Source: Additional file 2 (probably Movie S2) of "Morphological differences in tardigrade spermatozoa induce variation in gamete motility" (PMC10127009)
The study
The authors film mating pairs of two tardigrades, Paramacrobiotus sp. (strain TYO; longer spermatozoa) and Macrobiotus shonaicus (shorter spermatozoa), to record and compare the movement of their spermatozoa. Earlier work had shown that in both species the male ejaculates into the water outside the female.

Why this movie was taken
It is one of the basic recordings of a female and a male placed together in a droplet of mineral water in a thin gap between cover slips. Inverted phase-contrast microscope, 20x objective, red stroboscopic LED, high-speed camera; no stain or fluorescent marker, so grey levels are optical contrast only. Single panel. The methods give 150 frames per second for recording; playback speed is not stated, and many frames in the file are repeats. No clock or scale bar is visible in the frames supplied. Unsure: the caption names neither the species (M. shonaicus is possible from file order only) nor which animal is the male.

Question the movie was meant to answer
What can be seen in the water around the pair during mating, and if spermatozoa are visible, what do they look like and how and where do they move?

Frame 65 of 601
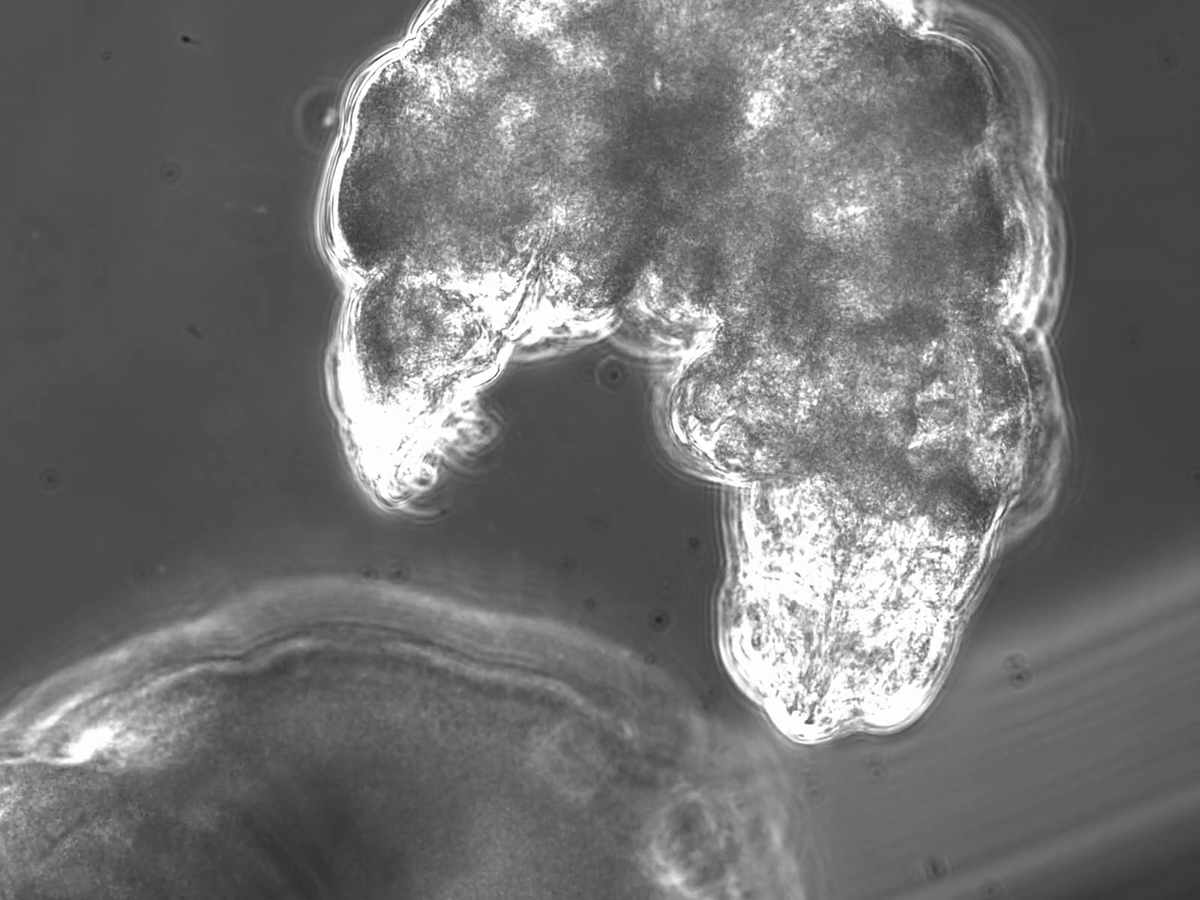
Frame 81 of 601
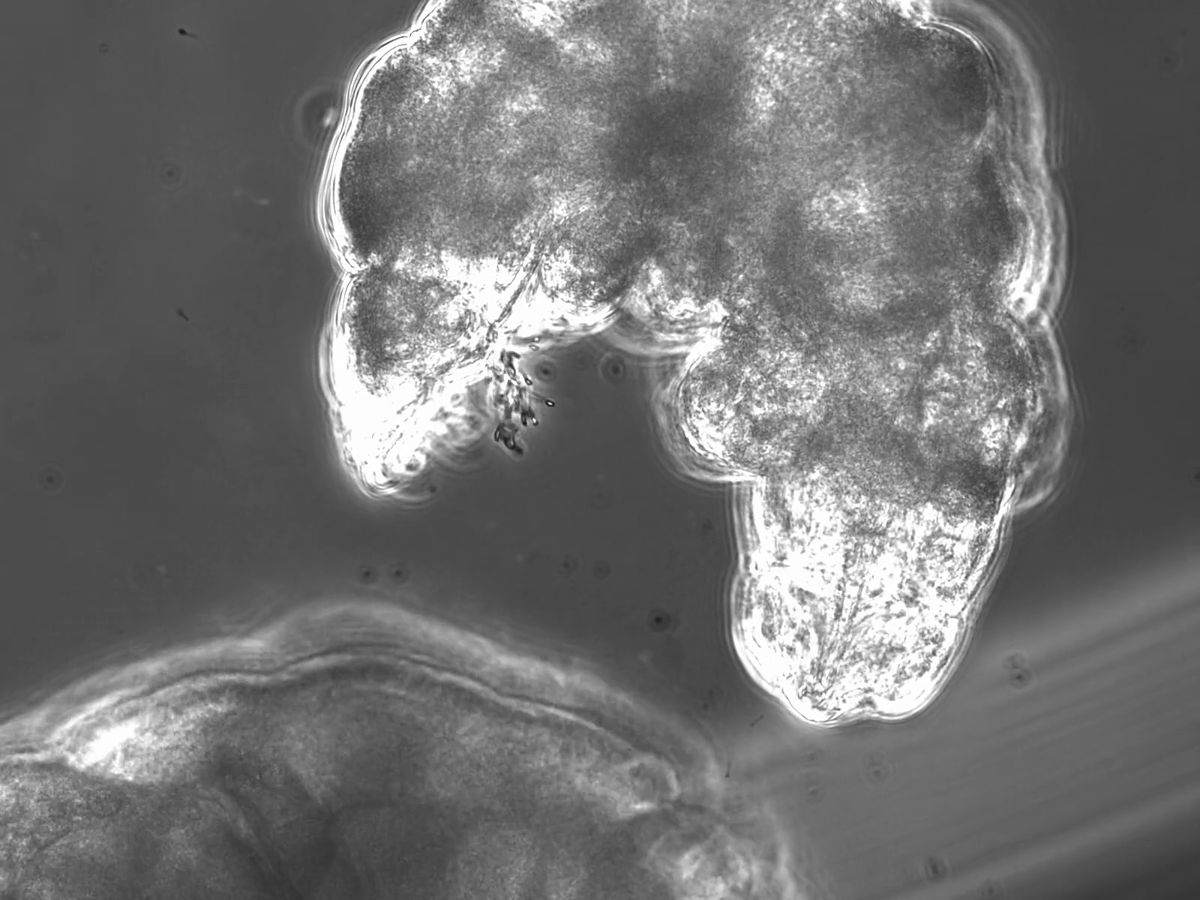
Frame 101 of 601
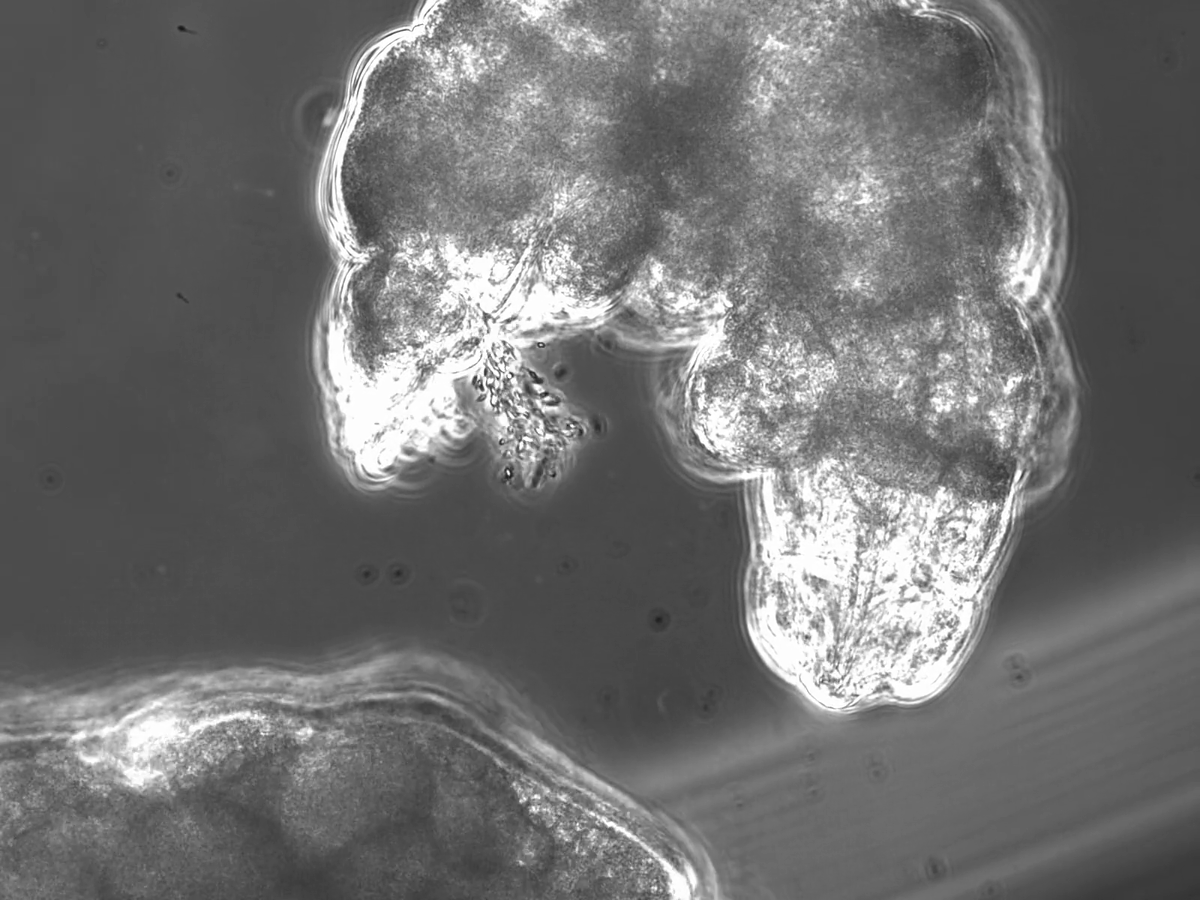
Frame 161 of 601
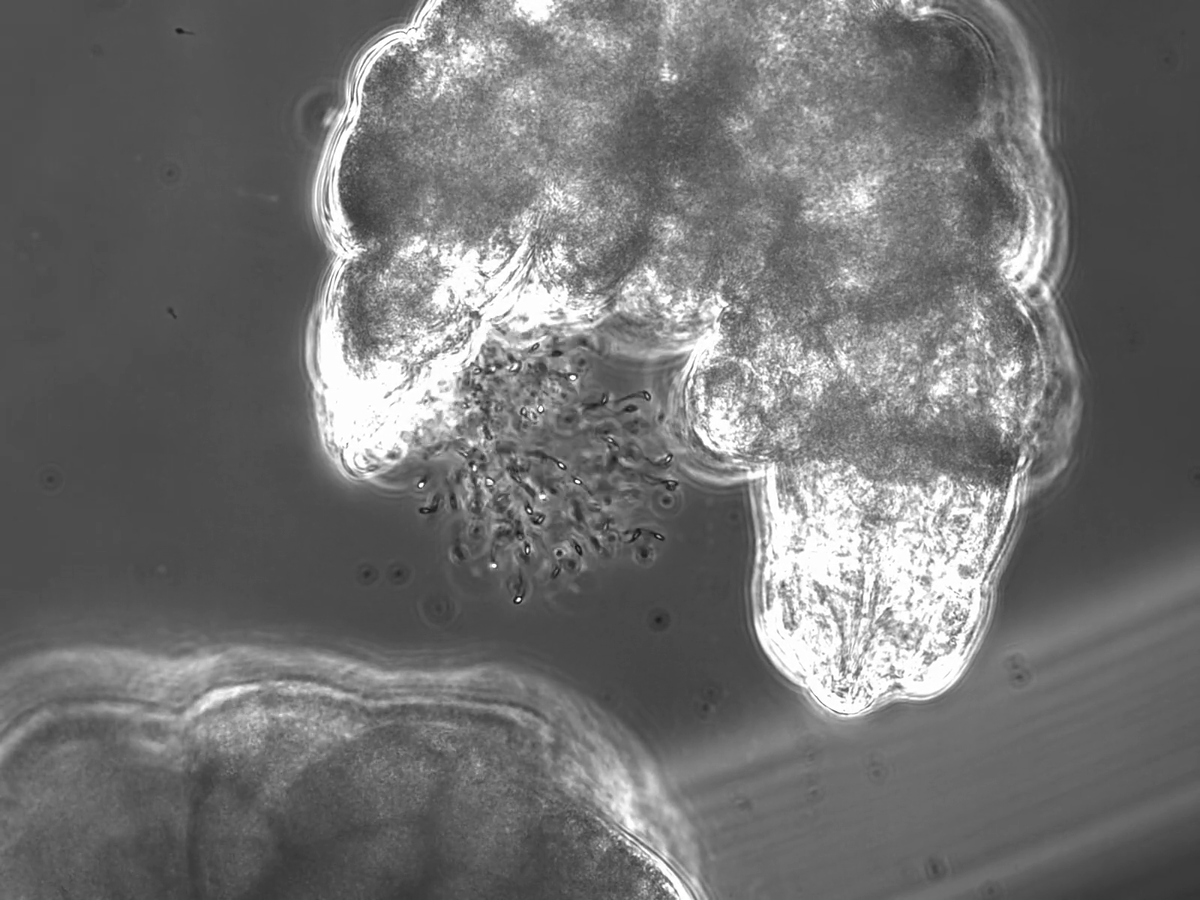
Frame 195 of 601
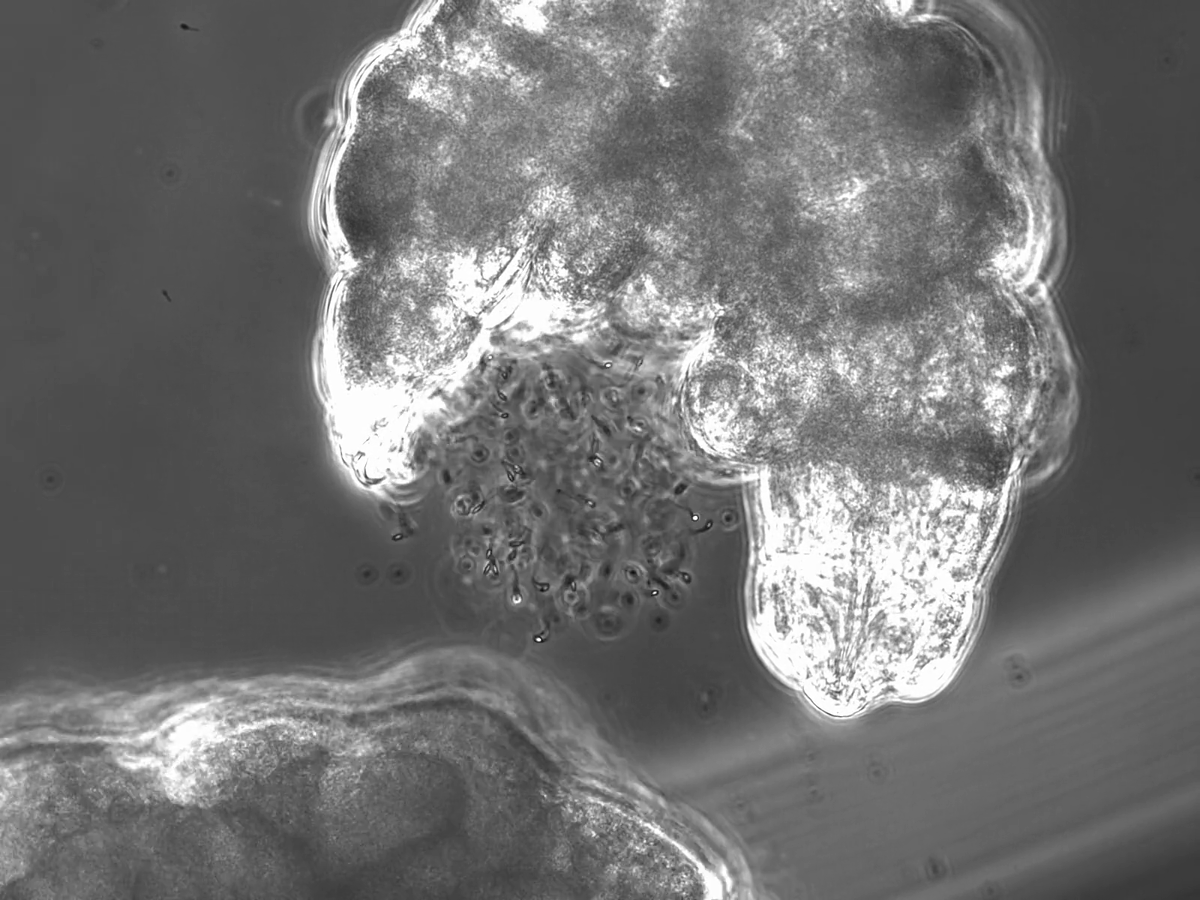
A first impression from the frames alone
Sperm appear to be folded already when they leave the male, with the bright joint facing outward. Seen: from frames 81-86 many released pieces are short dark rods with a bright tip facing away from the opening. In the narrow neck (frames 101-138) they lie roughly parallel, and at the rim (frames 155-172) bright ends still mostly face outward. Later free swimmers lead with the same bright end, and two strands trail from it. Inference: the fold is probably made inside the male tract and not triggered by water or by the female, and packing in the duct may give all cells the same heading, so the first burst spreads outward without a chemical cue. Alternative: cells fold within a few frames of touching water, or the bright tip is a refractive organelle and not the fold.

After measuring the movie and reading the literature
Tardigrade sperm may leave the male already folded
Soon after a male tardigrade releases sperm, the few cells that can be read have their bright mid-piece on the outer side and thin strands behind, but two separate strands are clear in only one cell, so folding inside the male is likely but not shown.

What could not be tested comes first. The duct is not visible, and no cell could be measured in the first 4-6 file frames of release. The claim that sperm fold inside the male is therefore an inference.

Release starts between frames 69 and 71, about ten file frames before the reader's start. The paper's Fig. 1B identifies the scene as Macrobiotus shonaicus, with the upper animal the male. By frame 77 small ovals with a bright centre can be made out. The paper's close-ups show that this is the mid-piece, which sits where the sperm bends back on itself. I detected seven such ovals at frames 77-83, about four cells. Two separate trailing strands are clear in one of them, at frame 81; none has a strand in front. In the recording of Paramacrobiotus, 8 of 8 legible ovals, from 12 sampled, have a strand on the side toward the male's opening. This fits cells leaving folded, with the mid-piece outermost, but two strands per cell are seldom resolved. A published review of sperm storage says that sperm become straightened in the spermatheca, so a bent form before ejaculation is expected. I put folding before or at exit at about 75%.

The second half of the claim, that packing in the duct gives a common heading which spreads the first burst, is not supported. In crops rotated at random the bright end pointed outward in 5 of 5 early detections, but these are about two cells. It did so in 11 of 13 at frames 121-169, and also in 11 of 12 late swimmers. Outward heading is thus no mark of release; cells that swim outward collect at the rim, and the female lies roughly that way. A test of whether the bright end leads in movement gave 12 of 17, but only 2 of 6 in the late swimmers used as control, so it is not usable. The front of the packet first advanced 20-25 pixels per kept frame, against a median cell step of 6, which suggests expulsion; the mask is rough.

The paper states that sperm swim with the mid-piece in front and draws them folded. Its other figures show tracks, waveforms, curvatures and sperm at the female, not the moment of exit. What remains new is timing only: the known form is present soon after release. Higher magnification at the opening, or staining of sperm in the testis, would decide it.

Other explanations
(1) Fold on touching water: about 20%. For: early frames unmeasured. Against: 1 cell folded by frame 81; no straight cell recognised, but the search for straight cells failed. (2) Bright tip is a refractive organelle: correct (mid-piece), about 90%; it lies at the bend, so it does not refute folding, but bright tip alone cannot prove folding. (3) Phase halo or focus: under 5% for the strands, which have a consistent side in two movies; spot brightness does vary with focus. (4) Rim selection: outward swimmers make the rim; about 50% as main cause of outward heading after frame 121. (5) Female cue: not excluded later, since outward is roughly toward the female; unlikely for the first burst, untested.

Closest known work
Nearest: PMC10127009 (source, opened): folded sperm that swim mid-piece first. Left as new: only the timing, that this form is present by about 10 file frames after first release, and strands on the opening side during release. PMC9201749 (opened): sperm straightened in the spermatheca as a post-ejaculation change, citing Rebecchi 1997; same implication, nothing on exit. PMC5830310 (opened): M. shonaicus testes full of sperm, no shape. PMC8162020, PMC9653662 (opened): sperm in testis or ovotestis, passages give no fold state. Rebecchi 1997 (testicular and spermathecal sperm of Xerobiotus) may already show the testicular fold; not available, not opened.

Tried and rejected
Darkest-side heading misread or missed two obvious swimmers in frame 445. Tail templates failed known cases or took the wrong end at frame 79. Ridge-length search for straight cells merged neighbours and gives no evidence either way. Movement direction: late positive control only 2 of 6, so not usable. Outward heading as a sign of release: contradicted by the late comparison, 11 of 12. Strand count: 1 of about 4 early cells clear, weaker than my first report implied. One scorer, who had already seen unrotated frames; early crops contain background that hints at outside; a check was unblinded. Ten literature searches found nothing on fold state at exit.

